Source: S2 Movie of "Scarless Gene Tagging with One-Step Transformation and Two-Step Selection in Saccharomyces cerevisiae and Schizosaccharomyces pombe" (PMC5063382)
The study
The authors develop a way to fuse fluorescent proteins to yeast genes at their own chromosomal loci without leaving a selection marker or other extra sequence behind, and use microscopy to look at the tagged proteins in living cells.

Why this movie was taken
It is one of two time-lapse movies of N-terminally tagged proteins in budding yeast (S. cerevisiae, W303-derived). Here the essential E3 ubiquitin ligase Rsp5 (NEDD4 homolog) carries yeast codon-optimized mNeonGreen at its N-terminus; the grey signal reports where the mNeonGreen-Rsp5 protein is. There is one panel and no other marker is shown. According to the methods, cells were in exponential growth and imaged at room temperature on agarose pads with a 100x oil objective and a CCD camera on an inverted fluorescence microscope. No treatment is described. The printed clock runs from 0.0 to 123.7 s over 100 frames, about 1.25 s apart. Scale bar 5 µm.

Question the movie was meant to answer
Where in living cells is the tagged Rsp5 protein found, and does its distribution change over about two minutes?

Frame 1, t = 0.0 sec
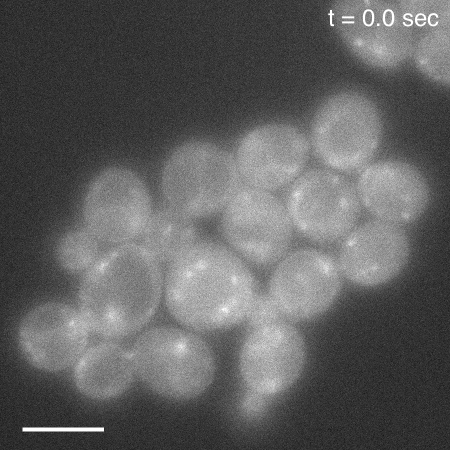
These budding yeast cells make Rsp5 as an mNeonGreen fusion from its own locus, probably as their only copy, so the signal reports a near-native pool. Rsp5 is essential, so if no untagged copy remains, growing cells mean the fusion functions at least well enough for viability. From other work, its C2 domain binds membrane lipids, its WW domains dock on PY motifs in adaptors such as the arrestin-related proteins, and its HECT domain passes ubiquitin to cargo. This marks permeases for endocytosis and for sorting through endosomes to the vacuole. The movie asks where this enzyme sits and whether its sites persist or turn over within two minutes.

At the start, Rsp5 is split between two pools. Most is diffuse in the cytoplasm, filling nearly every cell as a haze, while a smaller share gathers in a few brighter puncta per cell, many near the periphery and some further in. These are probably endosomes, Golgi elements or cortical endocytic sites, which this single marker cannot separate. One large cell has a dim oval interior, likely a vacuole excluding Rsp5, with the protein confined to a thin rim and to brighter patches at its ends. Several other cells, including the top-right and large central ones, have fainter dim cores that could be vacuole or nucleus. Widefield blur adds out-of-focus haze, so the diffuse share may look larger than it is. A small bud at the cluster's lower edge also contains Rsp5.

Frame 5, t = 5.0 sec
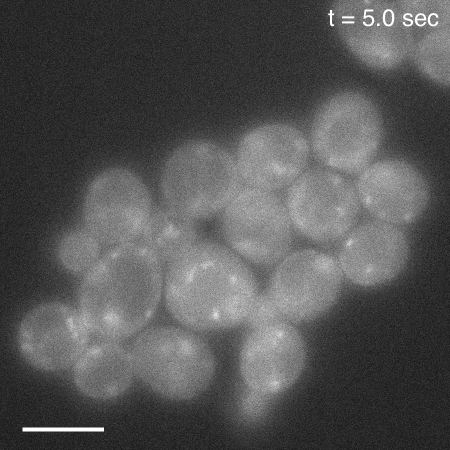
Rsp5's punctate pool is already moving within five seconds, while its cytoplasmic pool keeps the same overall distribution. In the large central cell, a bright site near the lower edge resolves into two neighbouring puncta, and only one remains distinct by 5 s. The other may have left the focal plane, released Rsp5 or merged; one plane cannot tell these apart. On the opposite side of this cell, separate puncta give way to a short curved line, suggesting that Rsp5 lies along an internal membrane, perhaps an endosomal cluster or the vacuole's edge.

Mobility differs between sites. A peripheral punctum in a cell on the cluster's right side hardly moves, as expected for a cortical or tethered site, whereas the bright punctum in a cell along the lower edge fades into a blur, probably by drifting out of focus. Such quick shifts fit small endosomal or Golgi-type carriers better than fixed aggregates, though their identity remains a guess.

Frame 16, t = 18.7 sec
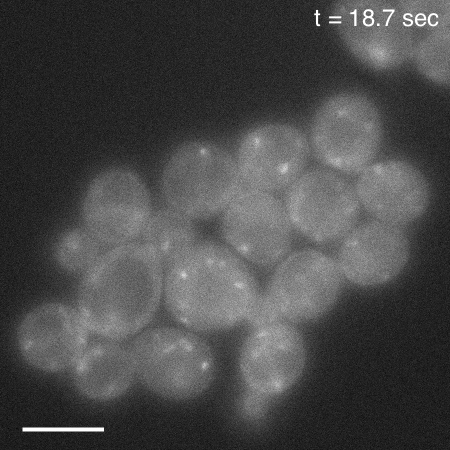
Rsp5's punctate sites turn over within about ten seconds in several cells, while the cytoplasmic pool stays evenly spread and dims by about a tenth, probably through bleaching. In the large central cell, the curved line breaks up into separate puncta within a few seconds, which favours clustered endosomes or Golgi elements over a continuous stretch of vacuole membrane. One of these brightens until about 13 s and persists, while the bright site near the lower edge disappears between 10 and 12.5 s.

New sites emerge elsewhere. The cell below gains a peripheral punctum that sharpens from about 10 s into one of the strongest sites in the cluster by 18.7 s, plus short internal streaks. At the cluster's upper edge, one dim cell gains a cortical spot that builds from about 10 s and is sharp by 17.5 s. In the cell to its right, a diffuse internal patch condenses into a compact bright punctum by about 12.5 s and stays, so some sites already outlast their neighbours. The near-stationary punctum in the right-hand cell has faded almost in place, so tethering there did not mean lasting signal.

Compartments moving through the focal plane could explain much of this. Local recruitment and release of Rsp5 is also possible, especially at sites that change without travelling.

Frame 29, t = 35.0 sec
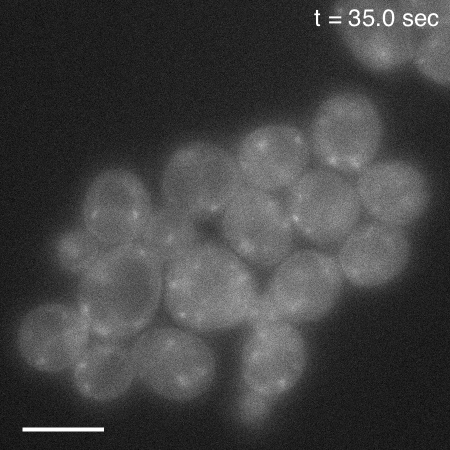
Rsp5 keeps exchanging its bright sites while its cytoplasmic pool stays broadly uniform, so the overall pattern holds although individual puncta do not. In the large central cell, the left-hand punctum is lost within about 2.5 s and the right-hand one fades soon after. A small site at its lower-left edge stays nearly in place throughout, so not every site is short-lived.

In the cell below, the internal streaks gather into a curved cluster by 21 s, resolve into two patches, then leave mainly one compact punctum by 30–32 s that is faint at 35 s. Its peripheral punctum also fades. This sequence suits clustered endosomes or Golgi elements moving, and possibly fusing, though rotation through the focal plane would look similar.

Puncta meanwhile sharpen on opposite sides of the upper-left cell and at the base of the top-right cell. This asynchrony between neighbours argues against a shared focus shift alone and fits each cell's own membrane traffic, probably with local Rsp5 binding and release.

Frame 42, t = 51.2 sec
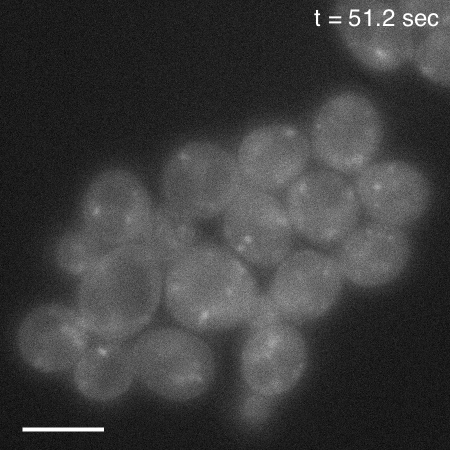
Rsp5's bright sites show a range of lifetimes here, while the cytoplasmic pool stays even. In the cell at the cluster's middle, a blurred patch near the lower edge brightens and lengthens by 42.5–46 s, then resolves into two adjacent puncta by 51 s. That suits an endosome or Golgi cluster separating, or perhaps one body dividing, though two overlapping structures coming apart in depth would look the same. On the opposite side of this cell, puncta peak around 42.5 s and then weaken.

In the large cell below it, a new site builds near the lower edge from about 38 s and lasts to 51 s, shifting by less than half a micrometre. The small lower-left site I noted as persistent is lost by about 40 s, some 30 s after it first became distinct, so it was only longer-lived. The upper-left cell keeps its left punctum throughout, strongest around 46 s. Its right one blurs at about 38–43 s, sharpens again by 46–49 s and then dims, so a site can lose and regain contrast in one place.

Puncta strengthening nearly in place probably reflect Rsp5 recruitment, although drift into focus remains possible.

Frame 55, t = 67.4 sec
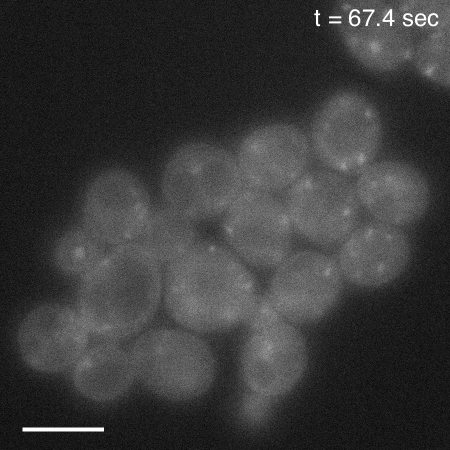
Rsp5 continues to redistribute among short-lived sites, while its cytoplasmic pool stays even and dims slightly, probably through bleaching. In the middle cell, the two adjacent puncta draw back into one blurred spot within 2.5 s, so my suggestion of a dividing body is weakened; neighbouring mobile endosomes or Golgi elements fit better. That signal then fades as a separate site appears at the cell's left edge by 60 s, peaks around 62–65 s and stays nearly in place.

In the large cell below, the lower-edge site is lost between about 56 and 60 s, after nearly 20 s within about half a micrometre. From other work, proteins of yeast endocytic patches last about 10 to 30 s (PMC10011730), so cortical recruitment is plausible, but focus drift could look similar without a patch marker.

The top-right cell now shows several sharp puncta around its rim. The upper-left cell loses its left punctum by about 57 s, after nearly 30 s, while its right one outlasts it by only a few seconds. Total site number stays roughly level, suggesting continual exchange rather than net relocation of Rsp5.

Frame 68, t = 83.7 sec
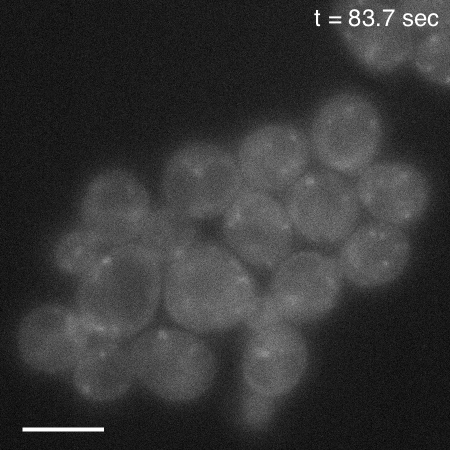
Rsp5 keeps cycling through short-lived bright sites while its cytoplasmic pool holds the same even distribution. In the middle cell, the left-edge site is lost by about 70 s, roughly ten seconds after it appeared, while the site on the opposite edge stays close to one position until about 79 s and then fades. A broader patch forms near the left edge by 84 s, slightly displaced, so it is probably a new or moved compartment.

Lifetimes differ even within one cell: the neighbour to the right loses one peripheral site within about 2–5 s but keeps another throughout. The cell below that neighbour holds an edge punctum nearly still until about 75 s. The punctum then moves about 0.6 µm along the edge, stretching and weakening until it is faint at 84 s. That travel suits a mobile compartment better than a fixed cortical patch that simply releases Rsp5.

The top-right cell's basal puncta blur into a faint arc, while the large vacuolated cell gains a bright spot on its upper rim. Its dim interior persists, supporting steady vacuolar exclusion. These opposing changes again indicate exchange rather than net relocation.

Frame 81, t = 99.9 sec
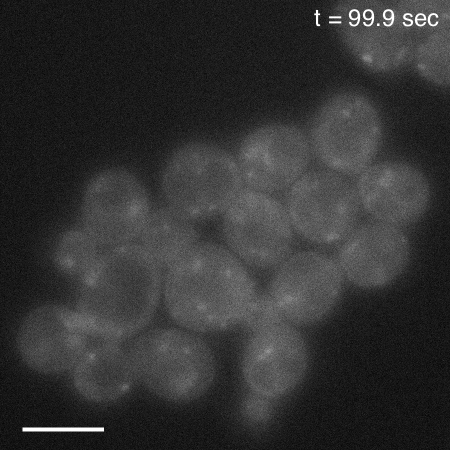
Rsp5 keeps its even cytoplasmic pool while its bright sites turn over, now with loss and gain overlapping inside single cells. In the middle cell, the left-edge patch sharpens into a punctum by 86 s and remains near that position until about 97 s, then is lost by 100 s. A lower site appears only around 86–89 s.

The neighbour to its right loses its upper punctum by 86 s. An interior site is distinct from about 87 to 92.5 s and weakens after 95 s. A separate site at the lower edge is already visible by about 90 s, while the interior one is still bright, and becomes the stronger by 94–95 s. Because the two coexist about 1.8 µm apart, one body moving to the edge cannot explain them; a second compartment arriving there or separate Rsp5 recruitment fits better.

In the large cell below, the right-edge site sharpens by 87–89 s, is gone by 92.5 s, and several interior puncta follow. The uppermost cell of this group similarly loses its right-hand punctum, then gains a diffuse cluster opposite. These sequences suit mobile compartments plus cortical binding and release, though depth changes could mimic both.

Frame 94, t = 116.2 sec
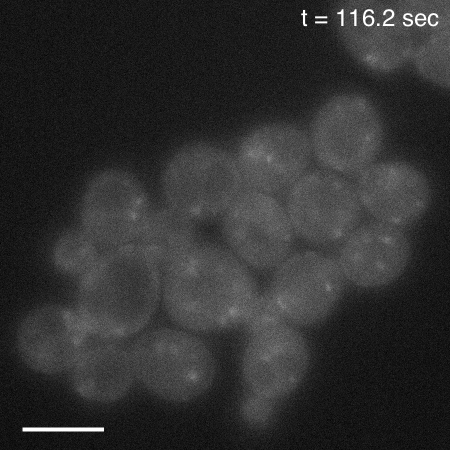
Rsp5 keeps swapping membrane-associated sites against a steady cytoplasmic pool. In the cell at the cluster's upper edge, the diffuse cluster I noted condenses into a bright patch by 105–107.5 s. By 111 s a compact punctum sits beside it, sharpest at 113.7 s and weaker at 116 s. An endosome or Golgi element could have separated from the cluster, or Rsp5 could have been recruited to a neighbouring one.

In the cell diagonally below it, the lower-edge site weakens by about 105 s but can be followed faintly as it shifts about 0.6 µm along the same edge, where it brightens again from 111 s. One sliding compartment is therefore at least as likely as a new site. Its lower neighbour loses a broad patch, then gains sharp puncta on opposite edges by about 111–112 s, both lasting to 116 s; these could be newly recruited endocytic sites. However, several neighbours gain puncta around 111 s, so a small focus shift may contribute. Elsewhere a small lower-left cell gains a brief edge site between about 104 and 110 s and loses its two earlier puncta by about 115 s, which again favours exchange over net relocation.

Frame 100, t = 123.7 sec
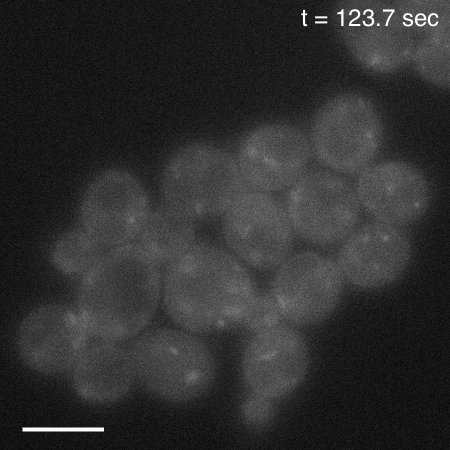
Rsp5 ends the movie as it began, mostly cytoplasmic with a few changing bright sites per cell. Of the two edge puncta that appeared at about 111 s in the cell right of the large central one, one fades almost in place between 117.5 and 122.5 s, while the opposite one persists and is clearest around 120 s. The budded mother's edge punctum likewise brightens until about 121 s and is gone by 123.7 s. These two roughly ten-second lifetimes suit local Rsp5 binding and release, though depth drift remains possible. The lower-edge site in the cell above behaves differently: it slides about 0.6 µm back along the edge as it fades by the last frame, while a patch builds on the opposite side, so this one looks like a moving compartment.

Internal sites are reshaped too. The upper-edge cell's compact punctum stretches into a short streak, and two puncta in the budded mother draw together into a similar streak. The middle cell gains an interior patch from about 120 s. These are probably endosomes or Golgi elements turning or clustering.

Over two minutes, Rsp5 exchanges sites without net relocation, and the large vacuole stays dim. This fits an enzyme held largely in a cytoplasmic reserve and engaging membranes transiently, but identifying those membranes needs a second marker.

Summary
Rsp5 works here as a mostly cytoplasmic ubiquitin ligase that concentrates for seconds to tens of seconds at a few sites per cell. From other work, adaptors and its lipid-binding C2 domain bring it to membranes, where it ubiquitinates permeases for endocytosis and vacuolar sorting. The movie shows only Rsp5's location, not cargo or ubiquitination.

At 0 s, Rsp5 fills the cells diffusely and forms peripheral and internal puncta. By 18.7 s the large central cell's brightest lower-edge site is gone, while its neighbours have gained new ones. Some sites lasted about ten seconds (60–70 s at the middle cell's left edge), others nearly 20 s (about 38 to 57 s near the large central cell's lower edge) or nearly 30 s (about 28 to 56 s in the upper-left cell). Internal sites clustered, separated and formed streaks, evident at 99.9 and 123.7 s. These are probably endosomes or Golgi elements; in other work, part of Rsp5 moved to the trans-Golgi when glucose was added (PMC4244573). Near-stationary edge sites may be endocytic, but at least two edge sites slid about 0.6 µm along the cell edge. Diffuse signal fell by nearly half, smoothly and in all cells, most likely through bleaching. Its distribution held, and one cell's large, probable vacuole stayed dim.

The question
The movie answers this partly. Rsp5 is found throughout the cytoplasm, with a minority in peripheral and internal puncta and little in the probable vacuole; the frames at 0, 18.7 and 67.4 s show this best. Its overall distribution does not change over two minutes, but individual bright sites do, as comparing the same cells at 18.7, 67.4, 99.9 and 123.7 s shows. Signal at the centre relative to the edge changed little and without a common direction across the cells, and the number of distinct puncta stayed roughly level, so there was no net move to the cell edge or interior. The bud's signal rose from about four-fifths of its mother's to about nine-tenths, but the bud also came into sharper focus, so this is not evidence of relocation. The movie cannot identify the compartments without a second marker, nor separate recruitment and release from movement through the single focal plane. No untagged cells are shown, so autofluorescence cannot be subtracted from the haze. Bleaching may also hide weak late puncta.

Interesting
First, edge sites differ in lifetime and behaviour. Some fade nearly in place after about ten seconds, within the 10–30 s reported for several endocytic patch proteins (PMC10011730), while others slide along the edge. Rsp5 may join endocytic patches for part of their life and also ride compartments beneath the membrane. Confidence is good for the variation, low for the cause. Two-colour imaging with Sla1 or Abp1, in fast z-stacks or TIRF, would test it, as would adaptor-binding mutants of Rsp5.

Second, Rsp5 forms short internal streaks. In the budded mother, a streak at 99.9 s resolves into two puncta by about 109–114 s and is a streak again by 123.7 s. This favours small neighbouring compartments over one fixed membrane seen edge-on, though tilting could look the same. I am fairly sure of the sequence, not its identity. Vps4- or Sec7-tagged strains and super-resolution imaging would distinguish them.

Third, the small bud contains diffuse Rsp5 but no clear puncta, although endocytic patches usually concentrate in growing buds. Rsp5 may be sparse at those patches, but the bud is blurred for much of the movie, so confidence is low. Z-stacks of many buds with Abp1 would settle it.

